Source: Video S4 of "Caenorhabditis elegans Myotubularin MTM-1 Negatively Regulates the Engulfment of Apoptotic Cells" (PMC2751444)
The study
The authors test what MTM-1, a lipid phosphatase, does in the clearance of dying cells in worm embryos, using RNAi, mutants, overexpression and fluorescent markers.

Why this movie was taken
It is one of a pair of confocal time-lapses following CED-1::GFP around single cell corpses; Video S3 is the control RNAi counterpart. The embryo is ced-6(qx17), a weak loss-of-function engulfment mutant, treated with mtm-1 RNAi. Green is CED-1::GFP (smIs34, ced-1 promoter), a transmembrane phagocytic receptor made by engulfing cells. The arrow marks the cell corpse being followed. Single panel, one channel. Embryos were mounted at the pre-comma or comma stage and imaged as z series of 1.0 µm sections; whether a single section or a projection is shown is not stated. Frames are stated to be 1 min apart; the file has 7 frames, with no printed clock or scale bar.

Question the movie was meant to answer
How does the CED-1::GFP signal around the arrowed corpse behave over time in this embryo?

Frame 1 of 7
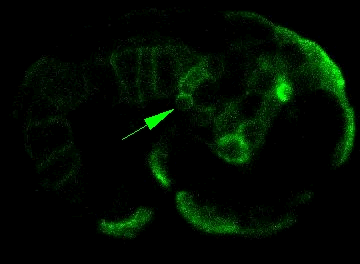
In this embryo, neighbouring cells are disposing of cells that have died by programmed death. *C. elegans* has no dedicated macrophages, so epidermal and other neighbours do the eating. From other work, CED-1 on the engulfing cell recognises the corpse, gathers where the two cells touch and signals through the adaptor CED-6 as pseudopods extend around it. A second pathway, CED-2/CED-5/CED-12, activates the GTPase CED-10 to drive actin remodelling. Once the corpse is internalised, CED-1 normally leaves the phagosome as it matures. MTM-1 removes 3-phosphates from phosphoinositides, lipids that help recruit proteins to membranes. The test is whether losing it changes CED-1 clustering or its later departure when *ced-6* is already weakened.

The arrowed corpse is being received by one neighbour, and CED-1 is strongly one-sided around it. The face touching the neighbour carries a bright band, four to five times brighter than the far side, which is a faint arc barely above background. This is what a phagocytic cup still poorly supplied with receptor on its far side would look like, though a single plane cannot show whether the cup is open. CED-1 also marks epidermal sheets along the embryo's surface and outlines cells inside; a larger, brighter ring deeper in the embryo may surround another corpse or simply be a cell's outline.

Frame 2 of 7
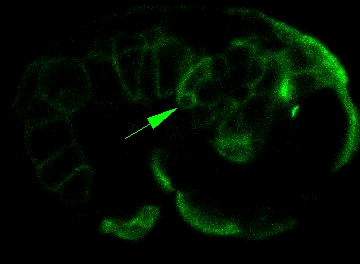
The engulfing neighbour still holds CED-1 around the arrowed corpse a minute later, and its relationship to the corpse is easier to read. A CED-1::GFP-lined membrane now curves from the adjoining cell along the corpse's outer side, so the small ring sits in the end of that cell's outline rather than merely abutting it. This supports the earlier guess that this neighbour is the eater, with its plasma membrane probably wrapped around the corpse, though a sealed phagosome still cannot be told from an open cup.

The receptor is now spread more evenly. The contact face has weakened by about a third while the flanks and far side have gained, so that face is about twice as bright as the far side rather than four or five times. Receptor spreading along extending pseudopods would do this. However, the deeper large ring has become a filled patch and interior cell outlines have changed together, as expected if the embryo or focal plane shifted, so I would not read this as recruitment yet. CED-1 shows no sign of leaving the corpse.

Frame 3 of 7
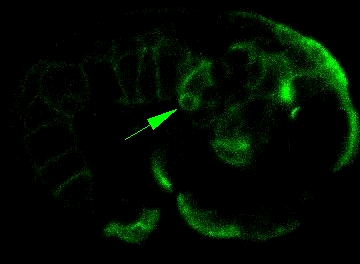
The engulfing neighbour keeps CED-1 around the corpse for a second minute, and the receptor now traces a rounder, more continuous ring, with the side away from the neighbour's body easier to follow. The neighbour's own outline still runs straight into that ring, so the corpse probably remains at its edge, in a nearly closed cup or a newly formed phagosome.

The contact face has barely changed, while the far side has crept up again, so receptor is still evening out around the corpse rather than piling up where the two cells first touched. The ring as a whole is only about one-sixth brighter, and the surface epidermis brightened by a similar amount, so this is not yet a convincing net gain. The field holds its pattern well over this minute, which makes the more complete ring less likely to be only a change of plane.

In other work CED-6 acts downstream of CED-1 (PMC11228867), so a ring in this weak *ced-6* mutant is not surprising by itself. What matters is whether it strengthens and then clears; two minutes show neither clearly.

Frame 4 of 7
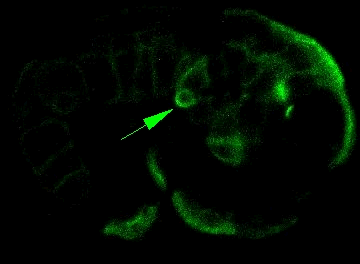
The engulfing neighbour now has more CED-1 around the corpse, and nearly all the gain is on the far side. That side has roughly tripled in one minute and is now the brightest part of the ring, while the face toward the neighbour's body is unchanged. Total signal at the corpse is up by about half, although other cell outlines, the deeper ring and the epidermis have all dimmed, so a general gain in signal cannot explain it. The ring's diameter is the same and its unlabelled centre remains clear, so a plane nearer the corpse's middle is unlikely to account for all of a one-sided rise.

The side that was nearly bare at the start is now the richest, as expected if receptor slides along the membrane or arrives with newly added membrane as pseudopods finish the wrap. The ring still joins the neighbour's outline, so closure remains unproven. The gain fits continued engulfment despite weakened CED-6. How losing MTM-1 might favour this is debated: one proposal is excess PI3P at the plasma membrane, but PI3P has been seen on phagosomes only after engulfment finishes, and another candidate is PI(3,5)P2 (PMC3260314). No lipid is labelled here. Clearance of CED-1 has not begun.

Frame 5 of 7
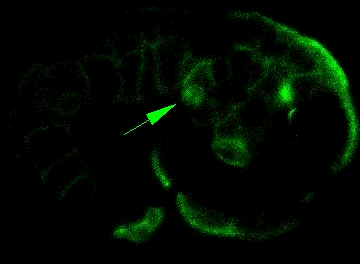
The engulfing neighbour no longer shows CED-1 as a clean shell around the corpse, but it has lost very little of it. In one minute the sharp ring has become a grainy patch with two brighter spots: the unlabelled centre has filled in and the far rim, the strongest part before, has dropped by about 40%. Total signal at the corpse is within about a tenth of its peak, so the previous minute's gain has held and the receptor has been rearranged rather than cleared.

A section grazing the top or bottom of the shell would look like this, and the phagosome could have moved up or down inside its host once sealed. Deeper cells keep the same pattern, apart from a sideways shift, while the neighbour itself changes, so any change of plane was small or local. Alternatively, CED-1 is starting to leave. In other work the retromer complex returns CED-1 from phagosomes to the plasma membrane (PMC9388098), and scattered carriers would blur a ring.

The test for departure is whether the total signal now falls, not just whether the ring loses its shape.

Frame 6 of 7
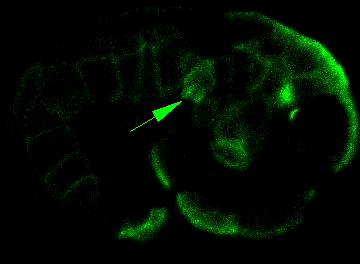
The engulfing neighbour still keeps most of its CED-1 at the corpse, now in two bright blocks separated by a dimmer cleft at the end of its outline. The ring has not re-formed, but the blocks are as bright as the brightest spots a minute ago, and total signal has slipped only by about a tenth. Relative to the brightening epidermis the fall is a little larger. This is a change of arrangement, with at most the beginning of departure.

Two blocks with a gap could be the opposite walls of the shell cut obliquely, a phagosome being deformed, or receptor gathering into patches before it is retrieved. One plane cannot separate these.

The neighbour's body is more filled with diffuse CED-1::GFP than in the last two minutes. It looked at least as filled early in the movie, while the receptor was still accumulating at the corpse, so this is more likely a section grazing the cell's upper or lower membrane than carriers loaded with retrieved receptor.

CED-1 withdrawal is therefore not yet shown: three minutes into the movie the ring was at its best, and two minutes after that nearly all the receptor is still there.

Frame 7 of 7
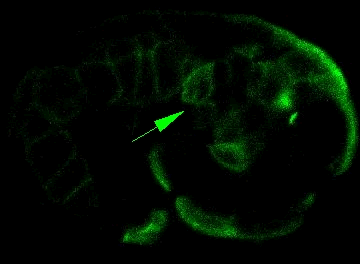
The engulfing neighbour has now lost the concentrated CED-1 at the arrowed corpse, and it went abruptly. Most of it was still there a minute ago; now nothing at that site stands out from the neighbour's own outline. That outline runs smoothly around the place the corpse occupied, with only a faint partition inside. The deeper ring and neighbouring outlines are unchanged in pattern and sharpness, so neither fading nor blur explains the loss. The corpse could still have slipped out of the section, but CED-1 leaving a sealed phagosome is the likelier reading, probably with receptor recycled to the plasma membrane. The neighbour's body remains partly filled and its outline is no brighter, so returning receptor is not seen.

The receptor began one-sided, spread to the far side and peaked at three minutes, lost its ring shape over the next two with little loss of signal, and was gone by six. Its onset was missed, so its full lifetime is unknown. In the paired control a corpse keeps a complete ring for at least 17 minutes; wild-type embryos average about 8 minutes (PMC9388098). The early loss here fits faster processing without MTM-1, but it is one corpse against one. CED-1 loss does not show that the corpse has been digested.

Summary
In *C. elegans* embryos, neighbouring cells eat dying cells. From other work, CED-1 gathers where the eater touches a corpse and signals through CED-6, while CED-2/CED-5/CED-12 activates CED-10 to drive actin remodelling. CED-1 later leaves the phagosome, with retromer helping to recycle it (PMC9388098).

Here, an adjoining cell, the probable eater, held CED-1::GFP mainly on its contact face with the arrowed corpse at 0 min; the far side was barely labelled. The receptor evened out over two minutes. At 3 min the far side roughly tripled and became the brightest part, around an unlabelled centre, while other outlines dimmed. This fits receptor spreading around the corpse as the wrap neared completion. The shell became a filled patch at 4 min and two bright blocks at 5 min, with only about 15% of the signal lost. The concentrated signal then disappeared within the last minute while the neighbour's outline remained. The likeliest sequence is late engulfment followed by abrupt CED-1 departure, despite weakened CED-6. Sealing, acidification and digestion were not visible.

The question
CED-1::GFP forms a ring around the corpse, strengthens and then disappears. The ring is present in frames 1–3, peaks in frame 4, loses its form but keeps most of its signal in frames 5–6, and is absent in frame 7. It was therefore visible for five to six minutes, and was lost within three minutes of its peak.

In the control counterpart, another *ced-6* embryo, the corpse keeps a closed ring through all 18 frames, at least 17 minutes, though it dims near the end. That corpse had taken about 12 minutes to acquire its ring, since the control clustering movie ends on what appears to be the same embryo and moment. Wild-type embryos average about 8 minutes of CED-1 (PMC9388098). The pair therefore fits a shorter CED-1 stay after *mtm-1* RNAi. It does not prove it: there is one corpse per condition, the onset was missed here, and the corpse may have left the section.

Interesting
1. The deeper, larger ring keeps CED-1 for all six minutes, though its shape varies. It is roughly half again as wide as the arrowed ring, so a living cell's outline is somewhat likelier than a stalled corpse; I am unsure. DIC and a corpse-specific marker such as exposed phosphatidylserine, followed in full z stacks, would distinguish them.

2. CED-1 shifts from the contact face at 0 min to the far side at 3 min, just before the shell loses its form. Receptor or new membrane may concentrate where pseudopods meet, making this a sign of closure. The shift is measurable, but its link to closure is a guess. Faster volumetric imaging with markers for actin and phosphoinositides would test it; which MTM-1 substrate matters in engulfment, PI3P or PI(3,5)P2, is disputed (PMC3260314).

3. CED-1 is uneven between cells: surface epidermis is bright, and the probable eater stands out from the fainter row of cells beside it. That difference is fairly secure within this plane; whether it sets eating capacity is a guess. Compare a *ced-1* transcriptional reporter with engulfment speed cell by cell, and raise CED-1 in weak expressers.

